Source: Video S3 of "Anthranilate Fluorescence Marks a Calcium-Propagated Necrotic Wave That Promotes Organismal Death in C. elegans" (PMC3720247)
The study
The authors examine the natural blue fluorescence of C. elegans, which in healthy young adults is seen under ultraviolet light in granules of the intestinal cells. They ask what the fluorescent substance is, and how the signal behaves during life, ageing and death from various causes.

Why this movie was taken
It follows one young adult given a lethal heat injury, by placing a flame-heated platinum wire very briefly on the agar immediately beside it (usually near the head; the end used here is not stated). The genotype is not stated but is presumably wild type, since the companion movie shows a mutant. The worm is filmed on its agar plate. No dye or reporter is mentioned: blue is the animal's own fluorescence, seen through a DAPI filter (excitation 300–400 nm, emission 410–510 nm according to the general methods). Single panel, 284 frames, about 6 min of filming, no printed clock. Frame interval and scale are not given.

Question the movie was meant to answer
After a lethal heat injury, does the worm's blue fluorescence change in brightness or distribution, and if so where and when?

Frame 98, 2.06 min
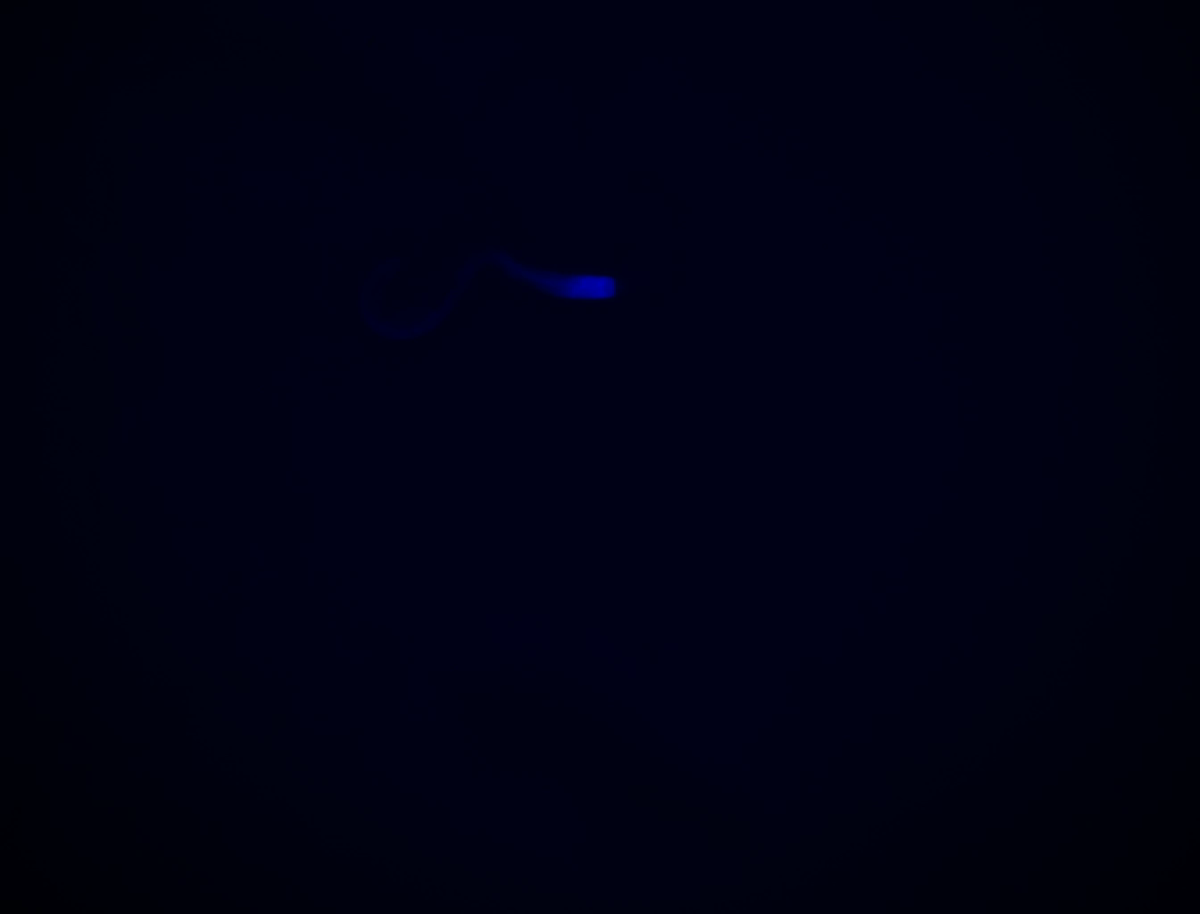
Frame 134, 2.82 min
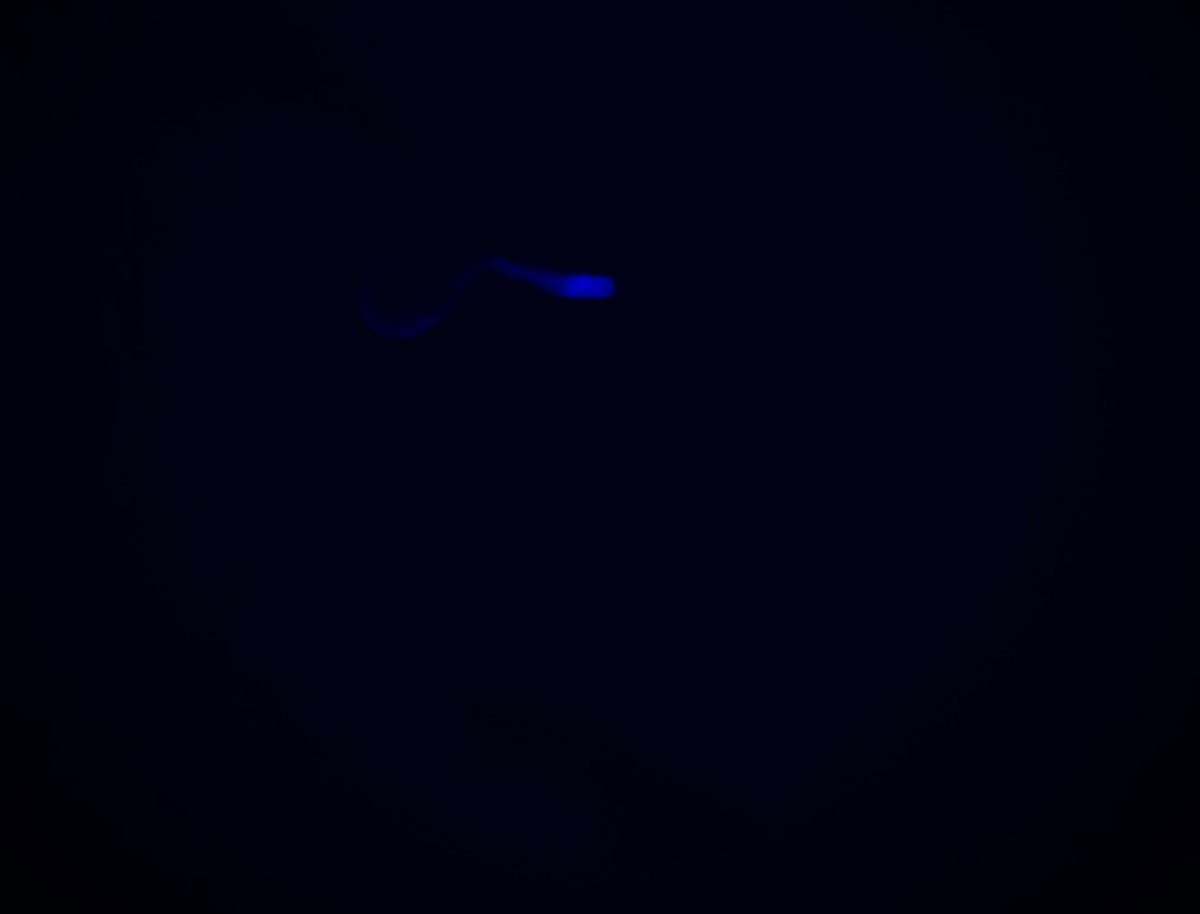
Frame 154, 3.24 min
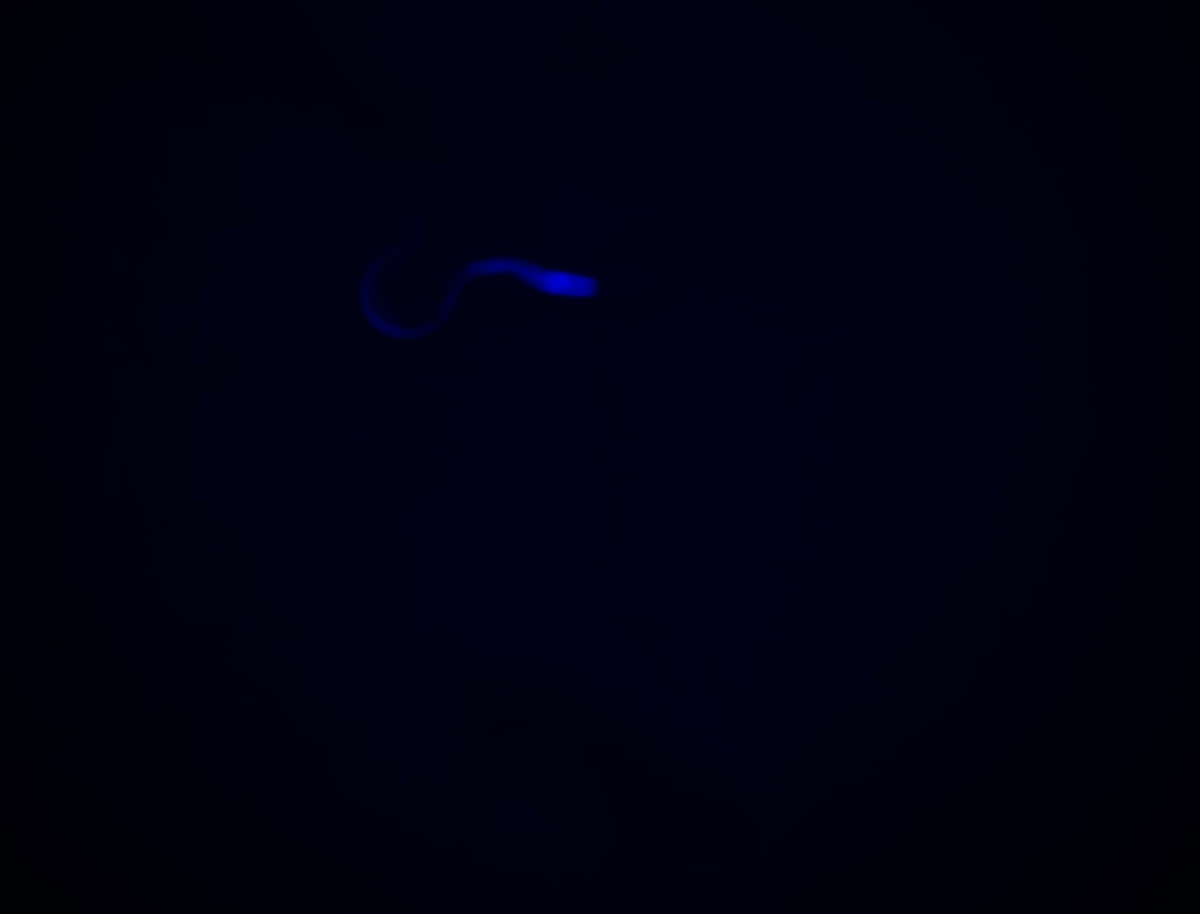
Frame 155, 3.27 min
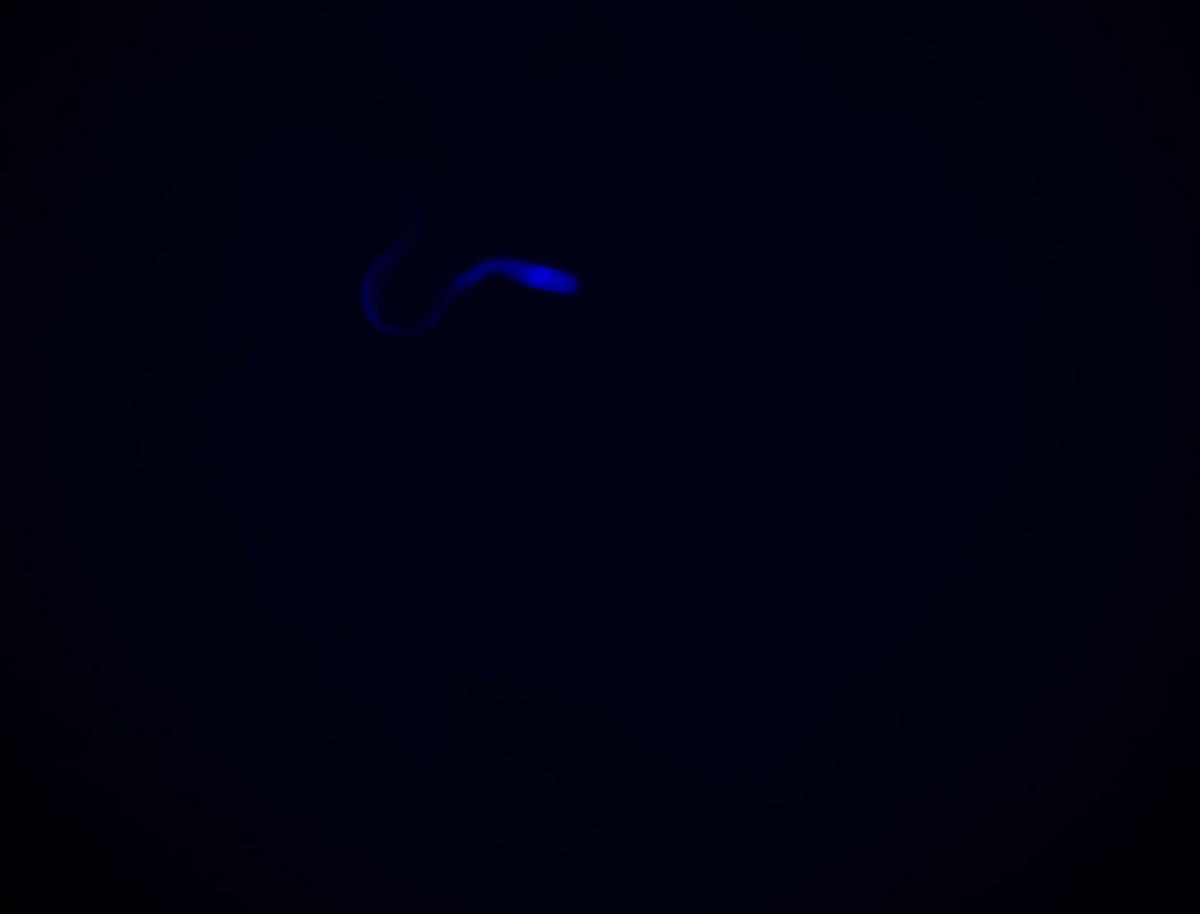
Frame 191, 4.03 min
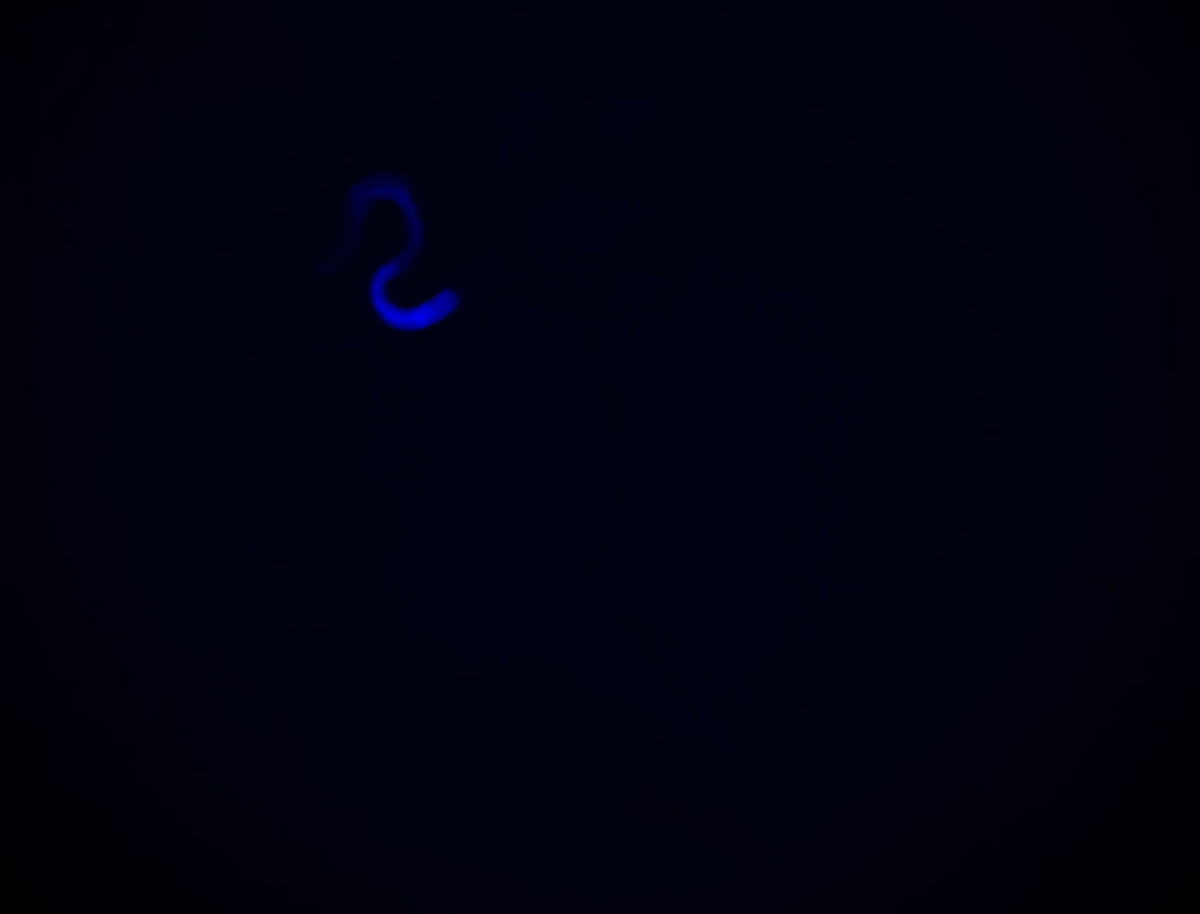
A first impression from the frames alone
A border fixed in the tissue separates two stretches of gut with different timing and strength. Seen: a step from strong to weak signal stays about a third of the way along the gut while the worm slides, coils and straightens, and is plain at 3.27-4.28 and 5.55-5.64 min. The near side reaches half its gain by about 3.2 min and the far side near 4.0 min, and the step only softens at the end. The earlier comparison with one inx-16 mutant found a border at a similar place, with the gut beyond staying dark. Inference: the signal does not simply fade with distance. It meets a boundary, perhaps a junction between particular gut rings where INX-16 coupling is limiting, or the edge of directly heated tissue.

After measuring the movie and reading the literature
Death glow steps at a fixed gut border
In one burned worm the blue death glow steps down at one place about a third of the way along the gut, and this place moves with the tissue; in one worm lacking a gap-junction protein the glow advances to a similar place and nearly stops, but three other dying worms measured show no matching border.

A burned C. elegans lights up blue from one end as its gut cells die. In this one wild-type worm the glow steps down about a third of the way along, as the first reader saw. I straightened all 284 frames. The step sits at 0.33-0.37 of visible length, and when the animal shortens by about 13% it moves in with the tissue (r = 0.81). Saturation and repeated frames are ruled out.

What cannot be tested here comes first. No cell borders are marked, heat dose is unknown, and there is one burned worm per genotype. Worms dying otherwise do not repeat the border: in the desiccation movie the order across the place is reversed, and in the old-age movie 0 of 2 usable worms show it.

The wording also needs narrowing. The step is already there near frame 20. Both sides climb nearly in proportion for over four minutes, so the half-time lag (3.3 against 4.0 min) is partly the near side reaching its plateau. Fold gain is larger beyond the border, not smaller. The gut beyond is a dim trough followed by a mid-body stretch that ends as bright as the near side, which resembles the second focus in Fig S3.

The best support is the single inx-16 worm. Its legend says the glow does not spread. In the pixels the front advances to about 130 px from the gut end within roughly a minute, then holds: 31 counts at 130 px, 7 at 140 px at the end. Relative to the falling background the far side does rise a little, but far less than the near side. The authors' group plot goes the other way, with inx-16 spread shrinking (Fig S13A), perhaps because the first bright zone fades.

Fig S14 adds an inx-16 worm killed without local heat: glow fills sharp-edged blocks one after another, with darker gut beyond. Sharp edges therefore do not require a burn. This favours cell-ring boundaries, and it fits the authors' own cell-by-cell model (Fig 7B), so the general kind is known.

I hold a delayed or blocked cell boundary at about 40%, a standing difference in gut content or cover at 30%, and a heat-injury edge at 25%. Seen: a tissue-fixed step, and a mutant front that nearly stops. Untested: which junction, whether it is the same one in both worms, and whether INX-16 limits spread there. What remains new beyond PMC3720247 is the fixed position in one worm and the mutant's advance before arrest in another.

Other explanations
1. Edge of heat-injured tissue, answering slowly and cell by cell (about 25%). For: both burned worms have the border at a similar distance (about 120 and 136 px); rise from 0.5 to 0.9 of that distance is nearly simultaneous in wild type; no such border in S1 or S2, which had no burn. Against: mutant glow takes over a minute to reach the edge; sharp edges also occur in Fig S14 without local heat. Not excluded.

2. Standing difference in gut content, thickness or cover by gonad and eggs (about 30%). For: near/far ratio about 3 throughout a tenfold rise; step visible from frame 20; larger fold gain beyond. Against: ratio falls to 1.75; mutant step grows from none to 5.6-fold. Probably contributes in wild type.

3. Front edge of a gap between an end focus and a mid-body focus. For: trough and early mid-body rise; Fig S3. Explains the trough, not the mutant halt. Compatible with the others, so given no separate share.

4. Imaging artefact (about 5%). Against: persists through many postures; no saturation or repeats.

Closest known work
Nearest: PMC3720247 (source, opened): INX-16-dependent, cell-by-cell spread of death fluorescence. Same: stepwise gut spread and its failure in inx-16. Left as new: in 1 wild-type worm a step at 0.33-0.37 of visible length fixed in tissue, and in 1 inx-16 worm an advance to about 0.40 before near-arrest, against the legend 'does not spread'.
PMC5863043 (2018, passages opened): mixed wave types including mid-body starts, body shortening at death; whole-stage heating showed no detected progression. No fixed border in passages read.
PMC3735983 (passages opened): repeats the wave; no border.
PMC3920094 (passages opened): INX-16 at gut cell contacts.
PMC13675006 (passages opened): int1 is a distinct compartment; int1 should end well before one third (inference).
PMC4931842: abstract only. The original papers on inx-16 and gut calcium waves did not appear in the searches and were not read.

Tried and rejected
Saturation or repeats: none. Dish-fixed edge: rejected. Weaker fold gain beyond: rejected. Uniformly weak gut beyond: rejected. Mutant far side completely flat: narrowed; raw signal goes from about 3-5 to 6-8 counts, and relative to the falling background (34 to 14) it rises from 0.09-0.15 to 0.43-0.57, against 0.09 to 2.7 on the near side. Universal border: not supported. S1 worm A's strongest step wanders (0.15-0.52), worm E's is at 0.18-0.19 with a dim stretch to about 0.45 then brighter gut; worm C's trace left the body and was discarded. S2 late anterior brightness discarded because swelling spoiled the local background; front timing used.

